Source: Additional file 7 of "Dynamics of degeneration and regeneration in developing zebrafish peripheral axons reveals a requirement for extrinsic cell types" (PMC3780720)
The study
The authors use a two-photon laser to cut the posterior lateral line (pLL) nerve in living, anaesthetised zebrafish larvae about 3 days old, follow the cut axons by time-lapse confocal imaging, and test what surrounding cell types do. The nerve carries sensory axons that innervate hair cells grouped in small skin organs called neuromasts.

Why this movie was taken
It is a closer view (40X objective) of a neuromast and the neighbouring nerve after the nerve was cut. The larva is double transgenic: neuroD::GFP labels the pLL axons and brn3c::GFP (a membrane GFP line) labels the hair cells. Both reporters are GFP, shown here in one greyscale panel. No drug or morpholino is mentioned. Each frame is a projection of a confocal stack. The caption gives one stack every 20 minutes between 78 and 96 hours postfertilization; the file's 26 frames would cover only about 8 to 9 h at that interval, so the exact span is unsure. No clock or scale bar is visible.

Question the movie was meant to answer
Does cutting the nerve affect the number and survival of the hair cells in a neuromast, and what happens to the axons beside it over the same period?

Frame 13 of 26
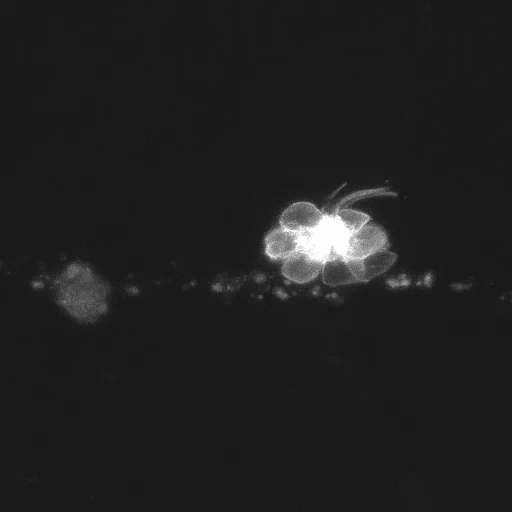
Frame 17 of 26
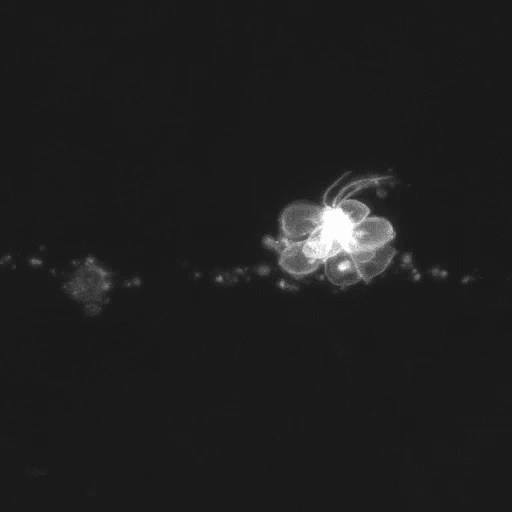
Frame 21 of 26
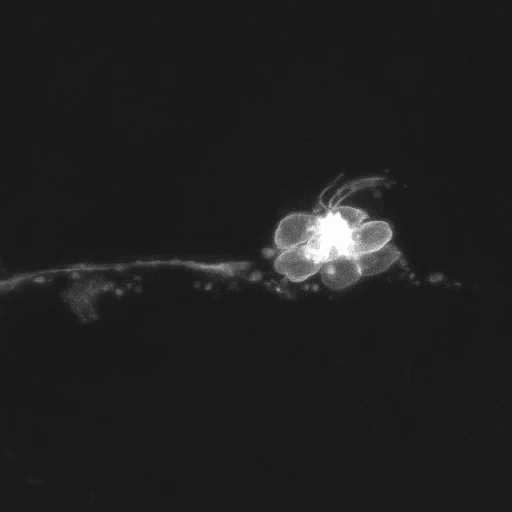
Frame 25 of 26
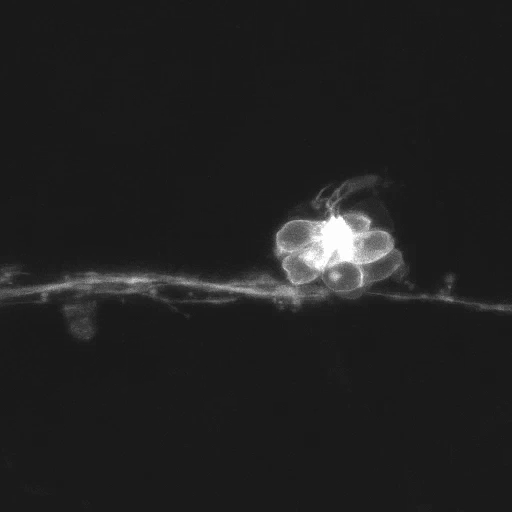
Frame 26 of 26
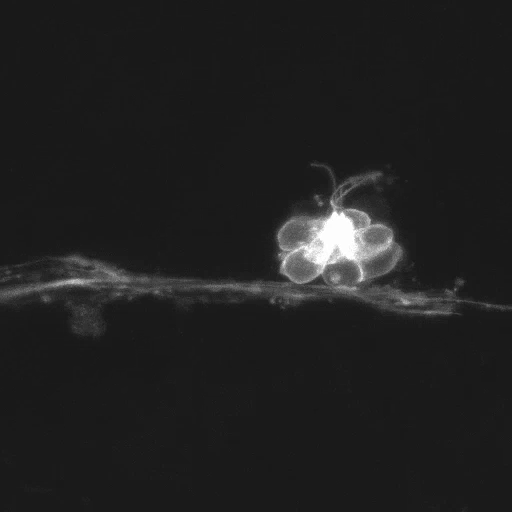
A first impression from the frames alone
A bright inclusion appears in a presumed young hair cell one stack after a nearby hair cell breaks up, and stays. Frames: the flank hair cell splits into rounded bodies in 15. In 16 a compact bright spot lies over the nerve-side cell. It dims and broadens by 17-18 but stays with that cell through 26. Established knowledge: apoptotic hair cell fragments are usually handled by support cells and macrophages. Inference: timing and persistence raise the possibility that a young hair cell, or a support cell that looks like one, engulfed a fragment of hair cell or axon. An internal GFP aggregate is the main alternative.

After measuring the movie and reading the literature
Bright body lodges over neighbour after cell death
In one fish, one time point after a sensory hair cell fell apart, a bright body appeared over a faint neighbouring cell and a spot stayed with that cell for the remaining eleven time points, but the flattened single-colour movie cannot show whether the neighbour swallowed it.

A neuromast is a cluster of hair cells among supporting cells. Here one hair cell on the left flank breaks up; the paper prints that moment as six hours after the cut, and it matches frame 15. What became of the pieces?

The main test comes first, and it cannot be run: the movie is a flattened single-colour stack with no label for the donor cell, macrophages or supporting cells. So engulfment, by anyone, is untested.

What is seen holds for one event in one neuromast. The dim nerve-side cell is empty in 13-15 (local contrast 17-18). In 16 it carries a compact spot of contrast 111, with clipped pixels. By 18 contrast is 58 and flux about half, yet the spot is found in 11 of 11 frames to the end. It arrives with a larger pale patch, which has its own edge in 17-19 and fades by about 21. It wanders within the outline, lies at the left edge in 22 and 24, and has a membrane line outside it in 25-26. In four other hair cells I saw no comparable inclusion in the frames viewed before the death. An automatic version of this control failed, missing the known spot in 3 of 11 frames.

I infer, at about 45%, an apoptotic body from the dead hair cell held by an unlabelled phagocyte. A bright-core fragment at the dying cell in 15 is gone from its place in 16, and the new spot is at least four times the flux of the axon piece beside it in 15. Against this, the fragment was not followed across 69 px, its flux (3,905) is lower than the spot's first flux, and the late spot is only about one to three times the flux of the axon fragments measured. An axon fragment keeps 15%, a GFP aggregate or Golgi spot 20%: weak spots also lie over two other hair cells, in 15 and in 23-24. Uptake by the young hair cell keeps about 15%.

Macrophages are known to enter zebrafish neuromasts and take up hair-cell debris within 20 min of drug injury, and supporting cells to form phagosomes in other species. What is left as new is only the position and long stay of one body. None of the four other movies opened can resolve it. Figure 5 shows only the break-up, and no passage found describes the later spot. I rate it as probably ordinary corpse clearance, worth a low score.

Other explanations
1) The young hair cell took it up: 15%. For: inside the outline in projection in most frames, clearly in 17-18 and 25-26; persistent. Against: at the edge in 22 and 24; no z-section; 1 event.
2) Endogenous GFP aggregate, Golgi or endosome in a young hair cell: 20%. For: weak spots over 2 other hair cells (15; 23-24); size steady in 19-26. Against: absent to clipped in one frame, brightest at onset, comes with a pale patch; nothing comparable seen before the death in four cells.
3) Axon fragment over or in the cell: 15%. For: a piece lay at (338,289) in 15, beside the spot's place in 16, and brighter axon pieces lay there in 6-10 (frame 9 piece, flux 7,014). Against: the piece in 15 has flux 2,509, about four times too little, and those in 13-14 have 2,374 and 3,188; focus change over 20-25 min is not excluded.
4) Another hair cell overlapping in projection: 5%; could give the pale patch, not the core.
Noise, bleaching and display scaling do not explain a clipped spot after three empty frames and its presence in 11.

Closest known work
Nearest: PMC7820375 (opened): in zebrafish neuromasts, macrophages enter within 20 min of neomycin and internalise hair-cell debris. Same organ, same time scale; differs in drug injury, labelled macrophages, and no claim that hair cells engulf. PMC4406144 (opened): macrophages engulf hair-cell debris in mouse utricle, actin baskets are seen, and live chick work on supporting cells is cited. PMC8319552 (opened): fluorescent aggregates in dying zebrafish hair cells; bears on the aggregate rival. PMC3780720 (source, opened): reports the death only. PMC11390485 (not opened, abstract opening): non-professional tissue cells can digest nearby corpses. Nine searches gave no report of a hair cell engulfing a neighbour. Left as new: only the position and 11-frame stay of one body with one young hair cell.

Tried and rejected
Axon piece in 15 as source: about four times dimmer than the first spot, but the later spot is much closer to axon-fragment flux, so this rival is kept at 15%. Automatic control discs in other cells, two versions: both caught membranes, and the second missed the known spot in 3 of 11 frames; replaced by inspection by eye. Fixed-window light budget: confounded by neighbours. Repeat at 20X: too small or saturated. Debris beside the upper-left cell as source of its spot in 23: debris still outside in 23 while the spot is present, so not that piece.

